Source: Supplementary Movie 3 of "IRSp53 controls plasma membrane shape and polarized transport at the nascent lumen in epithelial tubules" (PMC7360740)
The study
The authors ask what IRSp53, a protein with a membrane-curvature-sensing I-BAR domain that also binds actin regulators, does when epithelial cells build a hollow lumen. They use MDCK (dog kidney) and Caco-2 cells grown in 3D, plus zebrafish and mice. In Matrigel, a single MDCK cell can grow into a cyst, a hollow ball of cells around a lumen.

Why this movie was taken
It is one of two movies following IRSp53 alone in living MDCK cells during early cyst formation. The cells express GFP-IRSp53 and no knockout or drug is described. They were seeded as single cells on Matrigel, and imaging began 6 h later on a spinning-disk confocal microscope. Left: bright field. Right: GFP-IRSp53 (green). Images were taken every 5 min for 15 h; the file has only 60 frames, so it is probably an excerpt, and no clock is visible in the frames checked. Scale bar 10 µm. White circles, where present, are the authors' marks on GFP-positive structures.

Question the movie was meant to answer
Where in the cells is GFP-IRSp53 found during early cyst formation, and does its distribution change over time?

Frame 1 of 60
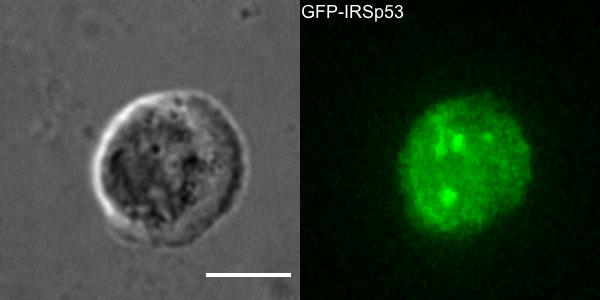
A kidney epithelial cell on Matrigel is at the start of building a cyst. In MDCK cells generally, the cell divides, the two daughters read the surrounding matrix as their outer, basal side, and apical proteins are carried in vesicles to the contact between them. That shared patch, the apical membrane initiation site, then opens into a lumen. IRSp53 could act at several of these steps, because its I-BAR domain binds curved, negatively charged membrane and its other domains recruit actin regulators downstream of small GTPases such as Cdc42. The movie asks where GFP-IRSp53 sits as this polarity appears.

At this point the system looks unpolarized. It is a rounded body about 18 µm across, with no clear cell-cell boundary and no lumen, so it is most likely still one cell, though a closely pressed pair cannot be excluded. Most GFP-IRSp53 is spread through the cell body, with no continuous enrichment at the cortex. A few brighter foci, roughly 1–2 µm across, lie inside the outline in separate places. They are probably IRSp53 on internal membranes, such as vesicle clusters or endosomes, but surface folds seen face-on or aggregates of overexpressed protein are also possible. Whether they move, merge or gather at one site should help separate these.

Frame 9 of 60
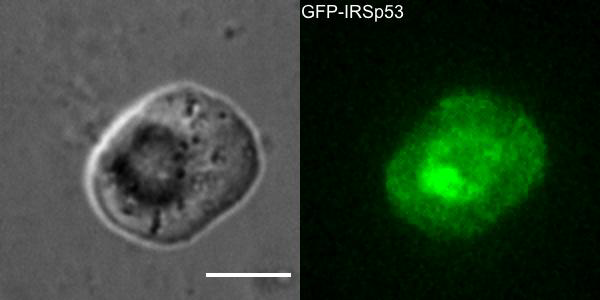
GFP-IRSp53 is gathering into one central region of the cell. Scattered foci give way to a ring-like arrangement, about 8 µm across at its clearest. The brightest signal then collects on one side, and by now it forms a patch 4–5 µm wide. The foci change shape and position from one image to the next, which favours mobile internal membranes over fixed surface folds or inert aggregates. The ring, however, comes and goes along with the bright-field texture, so shifts in focus or cell rotation probably contribute, and the one-sided patch still has to prove lasting.

The ring does not clearly outline a nucleus. The area inside it is dimmer than the ring but still about one and a half times as bright as the outer cytoplasm, whereas in another movie of this study nuclei appear as GFP-poor holes. The gathering membranes could be recycling endosomes or Golgi near the centrosome, lying above or below a nucleus that is out of plane, but no marker here identifies the compartment. The undivided outline, now slightly elongated, fits one cell. It shows no cell-cell contact, lumen or steady cortical IRSp53, so this is not yet evidence of an apical site.

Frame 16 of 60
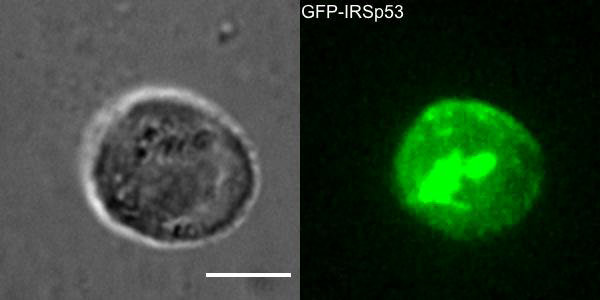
GFP-IRSp53 is now concentrating in one lasting internal domain, which meets the persistence test set earlier. The one-sided patch never disperses. A second focus, faint at first, brightens a few micrometres away, and the two then connect into a lobed band about 10 µm long across the middle of the body. The gap closes mostly because both regions enlarge, which suggests recruitment or membrane clustering there more than long-range transport, although saturated display may exaggerate their size.

The band could be coalescing endosomes or Golgi-associated membranes. It could also be IRSp53 on a contact between two tightly pressed cells, where an apical site would form. I saw no division, but a central band leaves a doublet possible. No lumen is visible.

IRSp53 also lines part of the outer edge, briefly on one side and now on another, with small foci beneath it. In both images the whole body brightens by about a fifth and its section shrinks by about a tenth in a single step, and the first time this reverses in the next image. A change of focal plane is therefore the likeliest cause, and stable cortical polarity is not shown.

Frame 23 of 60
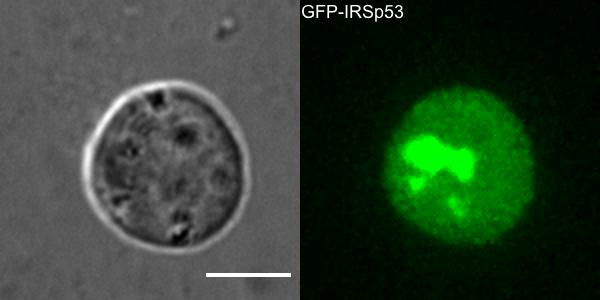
The cell keeps most of its concentrated GFP-IRSp53 in one internal, two-lobed domain, while the material around it reorganises. The domain first swells, inside a zone of weaker signal and small foci, and the lobes repeatedly part and touch. That zone then fades, and in the last step the domain becomes more compact, leaving two separate pieces 2–3 µm across. This suggests a dynamic cluster of membranes exchanging or shedding parts, although a change of focal plane could produce some of the sudden break-up.

The outline, briefly angular, has become smooth and nearly circular, and the remaining IRSp53 is now almost even through the body. Rounding, a more uniform cytoplasm and fragmenting perinuclear membranes would fit entry into mitosis, but no chromosomes or furrow are visible, so this is a guess.

The edge enrichment in my last note vanished at once, so it was transient. The changing, lobed shape also argues against a flat cell-cell contact, making a single cell more likely again.

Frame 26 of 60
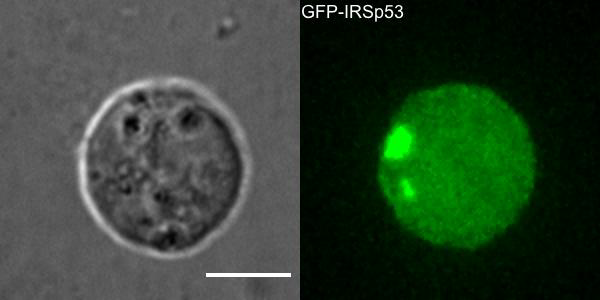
The cell's concentrated GFP-IRSp53 is dispersing, and what remains moves to one edge. The two-lobed domain, about 9 µm long, loses its inner lobe and shrinks within three images from about 34 to 11 µm², ending as a patch roughly 3 by 4 µm just under the surface. One accompanying focus fades and the other stays nearby. The domain's excess signal falls to about a third, yet total GFP in the plane stays the same while the cell's section grows, so IRSp53 has probably been released into the cytoplasm or spread on fragments too small to see. Loss of some membrane from the focal plane remains possible. Foci also fade into an even cytoplasm before division in another cell of this study.

The granules in bright field also rearrange, so the cell may be rotating, carrying the domain to its rim. The patch therefore cannot be read as delivery to the plasma membrane, or as an apical site, because no cell-cell contact or lumen is visible.

The rounder, swelling cell with nearly even IRSp53 fits early mitosis, and the shrinking domain fits mitotic break-up of internal membranes, but without a furrow or visible chromosomes this is still a guess.

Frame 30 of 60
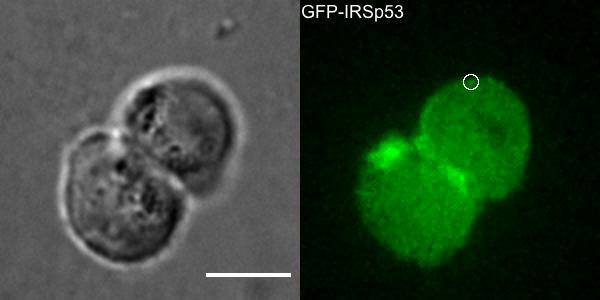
The cell has divided, making the two-cell stage from which a cyst can be built. It stays round, then elongates, and one image later a deep cleft separates two daughters about 13–14 µm across, lying along the axis of elongation. The cell had swollen to about 19 µm before it split, so halving it predicts daughters of about 15 µm, close to what is seen: this was one cell in mitosis, and my doublet alternative was wrong. The elongation probably marks anaphase, although the furrow closed between images.

As division approaches, the smaller GFP-IRSp53 focus fades and the rim patch dims to roughly half. What is left, only a small part of the earlier domain, lies in one daughter, at its outer edge near the cleft. That inheritance looks unequal, at least in this plane, but it concerns a remnant.

A new IRSp53 focus, 3–4 µm long, lies on the daughters' contact, with a fainter one at the cleft. Its timing fits furrow membrane or the midbody, which in MDCK cells helps place the apical initiation site, but overlapping membrane could contribute. No lumen is visible. The authors' circle lies about 1 µm beneath the other daughter's free surface, where I see no clear enrichment.

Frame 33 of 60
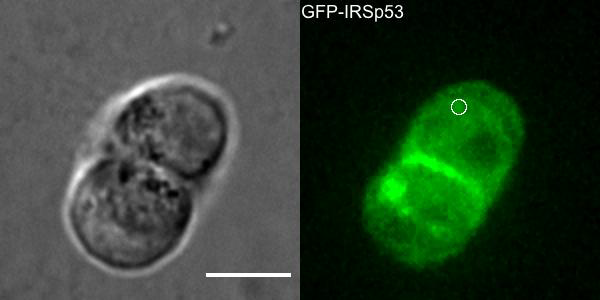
The two daughters are sealing together, and IRSp53 is enriched along their new contact. In a single image the earlier focus becomes a line about 10 µm long spanning the interface, brightest nearest the inherited patch. It holds about twice the cells' typical signal and spreads more evenly toward the other end. Meanwhile the cleft shallows and the doublet smooths into a capsule, as expected when adhesion spreads. Two apposed membranes would double any signal, but the free edges show little enrichment, so IRSp53 is probably recruited here, perhaps with junctional actin. In two other cells of this study the line also appears within a few images of division. For one image a fainter arc closes a loop beneath the contact; it could be the rim of a tilted contact or internal membrane.

Growing dim areas probably mark nuclei re-forming. The rim patch regains signal, then lies farther inward with small foci beside it, favouring an internal membrane cluster, though focus or rotation may contribute. In the other daughter a faint circled punctum emerges, rising from no contrast to about 1.3 times its surroundings as it moves from about 1 to 2.5 µm below the free surface. The authors describe such structures as leaving the plasma membrane; here its origin is not resolved. No lumen is visible.

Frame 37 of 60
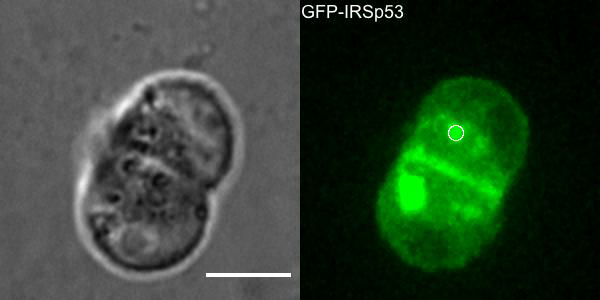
Both daughters are probably orienting their internal membranes toward the shared contact, the axis along which a lumen could later open. The circled punctum in the daughter without the large patch brightens into a clear focus 1–2 µm across and moves inward in uneven steps, from about 7.4 to 4.3 µm from the contact. That favours a real vesicle or endosome cluster. Its net pace, about 0.15 µm per minute, is far below that of continuous motor transport, suggesting pauses or slow repositioning, and it has not reached the contact. In other MDCK doublets, apical proteins are taken in from the matrix-facing surface and carried to the contact [PMC4822036, PMC11609601]; this path would fit, but no apical cargo is marked here.

New, weaker foci appear around it, so IRSp53-positive membranes are not confined to the daughter with the large patch. There, the patch enlarges to nearly twice its signal, then compacts into a dense block about 3 by 4.5 µm, while foci gather near the contact's other end. The presumed nuclei now lie toward the outer poles, leaving these membranes between nucleus and contact.

The contact stays enriched and becomes more even along its length. No single apical site or lumen is visible.

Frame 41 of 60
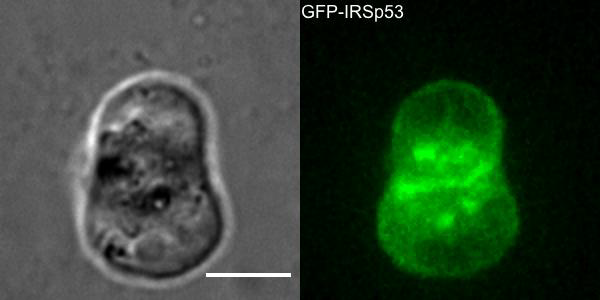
Both daughters now hold IRSp53-positive membranes between nucleus and contact, making the pair more symmetric. In the daughter that inherited the dense patch, the block first elongates toward one end of the contact, then breaks into an arc of foci bordering the presumed nucleus, and now only two clear foci remain. In the other, flanking foci brighten as the patch breaks up, leaving one bar about 3 µm long and a more diffuse cluster. Fragmentation of a membrane cluster would explain the arc, and argues against an inert aggregate, but the doublet turns and its bright-field granules shift, so some foci may simply change focal plane.

The circled vesicle keeps closing on the contact, from roughly 4 to 2 µm away, then is neither marked nor distinguishable. It may have fused, but the contact shows no local brightening there, so delivery is unproven.

The contact stays enriched while it turns by nearly 40°, about twice as far as the pair's long axis. It starts perpendicular to that axis, ends tilted by about 20° and bends at one end, which could reflect junctional tension or a tilted view. IRSp53 still lines it broadly, with no lumen visible.

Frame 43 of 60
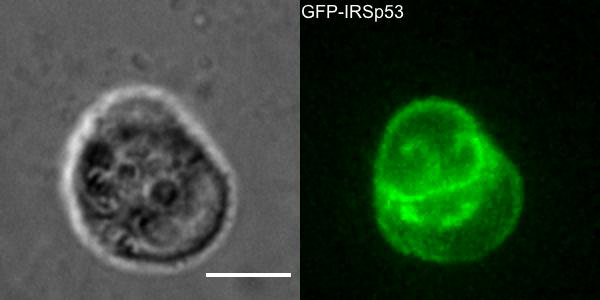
The pair is probably tipping out of the imaging plane rather than packing more tightly. The doublet keeps its waist for one image, then within the next shortens from about 23 to 20 µm as the waist fills in, mostly on one side. Its section shrinks by about an eighth while its width stays near 17 µm, and bright-field granules rearrange at the same step. Compaction would be expected to widen the pair, so spreading adhesion or contractile actin is not needed to explain this, though growth in thickness cannot be seen. The IRSp53-lined contact, briefly thinner and straighter, now curves up around the smaller-looking daughter, probably partly because it is seen obliquely.

The internal IRSp53 membranes change sides in prominence. The bar in the smaller-looking daughter lengthens, then fades to a weak focus, while its neighbour's foci become two bright bars just beneath the contact. Tipping could exchange which clusters are in focus, so this is not evidence of transfer or delivery.

IRSp53 also outlines the smaller-looking daughter's free edge more clearly, so it is not exclusive to the contact. The GFP signal shows no opening along the contact, hence no clear lumen.

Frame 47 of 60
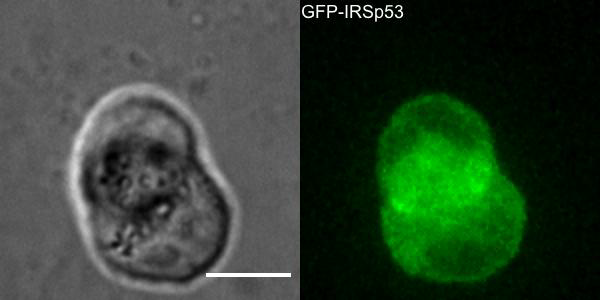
The pair comes back toward its elongated view. Over three images it lengthens from about 20 to 23 µm while its width stays near 17 µm, and its waist returns, so the shortened outline did not last. A doublet tipping back into the plane explains this most simply, though a reversible shape change is possible.

Before this, the IRSp53-lined contact stays curved, but the bars beneath it disappear in a single image just as foci sharpen in the other daughter. Such abrupt alternation favours membranes passing through focus over transfer between cells. Then the line and most foci give way to a broad, hazy zone about 9 by 13 µm, ending in brighter patches near the two sides of the waist. This is most simply the same contact tilted and seen partly face-on, with IRSp53 spread across it and perhaps denser toward its rim. Real dispersal of IRSp53 into the cytoplasm remains possible.

Bright-field granules cluster in this middle zone while clearer, GFP-dim regions, possibly nuclei, occupy the poles, so the inward-facing arrangement persists. The broad zone shows no dark cavity, hence no evident lumen.

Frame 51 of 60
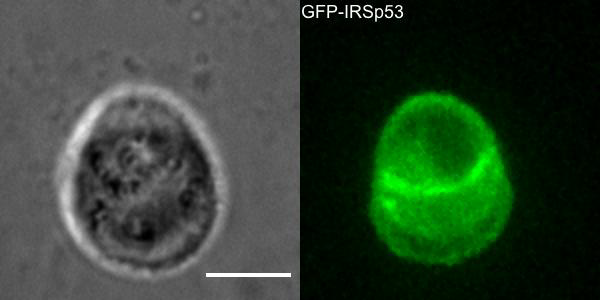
The daughters still hold IRSp53 at their shared contact, and the way it reappears argues against the dispersal into cytoplasm I left open. The hazy middle zone persists at first, while its brighter ends strengthen at the two sides of the waist. Then, within one image, it resolves into a continuous line about 14 µm across that ends at those same sides. A tilted contact rolling back to edge-on explains this better than rapid re-recruitment, especially since the bright-field granules rearrange and the pair rounds up again, from about 22 to 20 µm long, at that step.

The contact bows into one daughter and cups the other's dim, 8 µm area, probably its nucleus. Unequal cortical tension or pressure could bend it, though viewing angle may contribute. That nucleus now lies close to the contact, so the earlier nucleus-outward arrangement is not fixed.

Several foci appear beneath the contact, but only one remains distinct, near its end. IRSp53 also outlines the free edges more weakly. The contact shows no separation of its two membranes, hence no visible lumen.

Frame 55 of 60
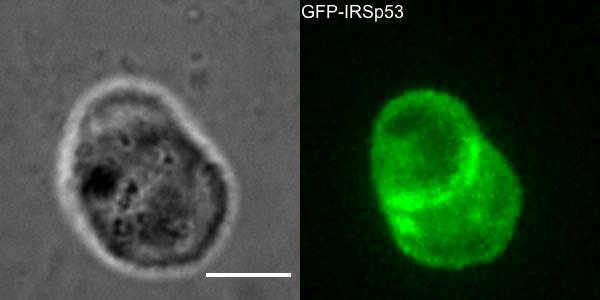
The daughters keep their IRSp53-lined contact while it changes shape, so the enrichment is a stable feature of the pair even though its pattern along the line is not. The line first breaks into a broad, patchy band, then a kinked row of clumps, and finally smooths into a deeper cup around one daughter's dim, probably nuclear, area. IRSp53 ends up strongest along the contact's two arms and weaker between them. Junctional actin remodelling or denser protein near the contact's rim could explain this, but an oblique view could too. The contact also swings by roughly 20°, but the long axis of the whole pair turns by about the same angle in the same direction. The doublet is therefore turning as one body, and the swing needs no unequal tension between the daughters.

The focus near one end of the contact stays visible throughout and grows from about 1.5 to 2.5 µm, suggesting local membrane clustering. It stays within about 2–3 µm of the contact, at times with no clear gap, but the contact does not gain signal as the focus fades, so delivery is not shown. The two contact membranes show no gap, hence no visible lumen.

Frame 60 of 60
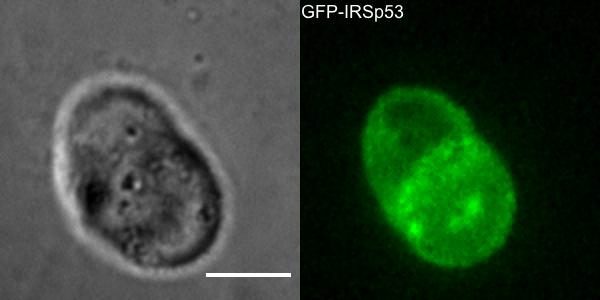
The pair ends the movie as a two-cell stage with IRSp53 still at the contact but no visible lumen. The line cupping one daughter thins and breaks into a wide, mottled band. In the last image, as bright-field granules rearrange and the body dims by about a sixth at constant section, it becomes an uneven arc bowing the opposite way, into the daughter it used to cup. A curved or S-shaped contact seen from a new angle or focal plane probably explains this, so its earlier cup need not reflect unequal tension.

In the other daughter, a faint internal focus brightens over several images, gains a smaller neighbour, and becomes a bar about 4.5 µm long. This suggests clustering membranes, with focus as an alternative. The bar lies several micrometres from the contact, so delivery remains unproven, and the focus near the contact's end also persists.

Overall, IRSp53 moves from internal clusters, which largely disperse as the cell enters division, to the contact plus re-formed clusters afterwards, with weaker signal at free edges. Whether the contact is apical needs a polarity marker.

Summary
An MDCK cell builds a cyst by dividing, keeping its daughters attached and, in other work, sending apical membrane to their contact [PMC4822036]. Times use the stated 5 min per frame, so the file covers about 5 h of the 15 h recording; about 35 min from rounding to division fits a normal mitosis.

At first, one round cell holds diffuse GFP-IRSp53 and small internal foci. By 40–75 min these give way to a larger internal cluster, probably of membranes. From about 110 min the cell rounds and swells and the cluster shrinks, losing most of its excess signal while total GFP in the plane stays steady. The cell divides by about 145 min, and the remnant appears in one daughter, then regrows about threefold. IRSp53 marks the new contact at once and lines most of it from 150 min.

Around 180 min, foci lie between nuclei and contact in both daughters, and one circled focus moves inward. From about 210 min the pair repeatedly shortens and lengthens and probably rolls, so the contact appears as a line, haze or arc. At 295 min it remains a doublet without a visible lumen.

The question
The movie answers this partly. GFP-IRSp53 is in the cytoplasm and internal foci before division (frames 1–29), without lasting cortical enrichment; the clusters largely disperse during mitosis (frames 22–29). After division it is also at the cell-cell contact at about twice the cells' typical signal (frames 30–60, clearest at 31–42 and 51), in re-formed clusters in both daughters, and more weakly at free edges. So its distribution clearly changes with the two-cell stage.

The circled focus emerges about 1–2 µm below the free surface and goes from about 9 to 2 µm from the contact (frames 30–40), which suggests inward vesicle traffic. Its origin at the membrane and its fusion are not seen. With one cell, no polarity marker and no visible lumen, the movie cannot show whether the contact is apical or whether IRSp53 enters a lumen.

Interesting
First, the large IRSp53 cluster nearly disappears as the cell divides, then regrows around a remnant in one daughter while the other builds foci of its own (frames 22–41). This fits membranes that break up in mitosis and reassemble, more than inheritance of an intact store. I am fairly sure of the loss and regrowth in this plane, unsure of the cause. Z-stacks with Rab11, Golgi and centrosome markers across many divisions would test it; near-endogenous expression would check for overexpression artefacts.

Second, IRSp53 lines most of the contact within a few images of division, not just one spot, and does the same in two other cells of the study. It may join the new junction before apical identity is refined. I am fairly sure of the enrichment, less so of its role. Image it with E-cadherin, podocalyxin and a membrane dye, and compare I-BAR mutants.

Third, the pair turns as one body after division, by about 45° in the first hour and then back and forth, and seems to tip out of plane, since it shortens without widening (frames 30–60). This could reflect traction on matrix, or only passive drift. I am sure of the turning, moderately sure of the tipping. Fast 3D imaging with nuclear markers and beads, with or without myosin inhibition, would separate these.

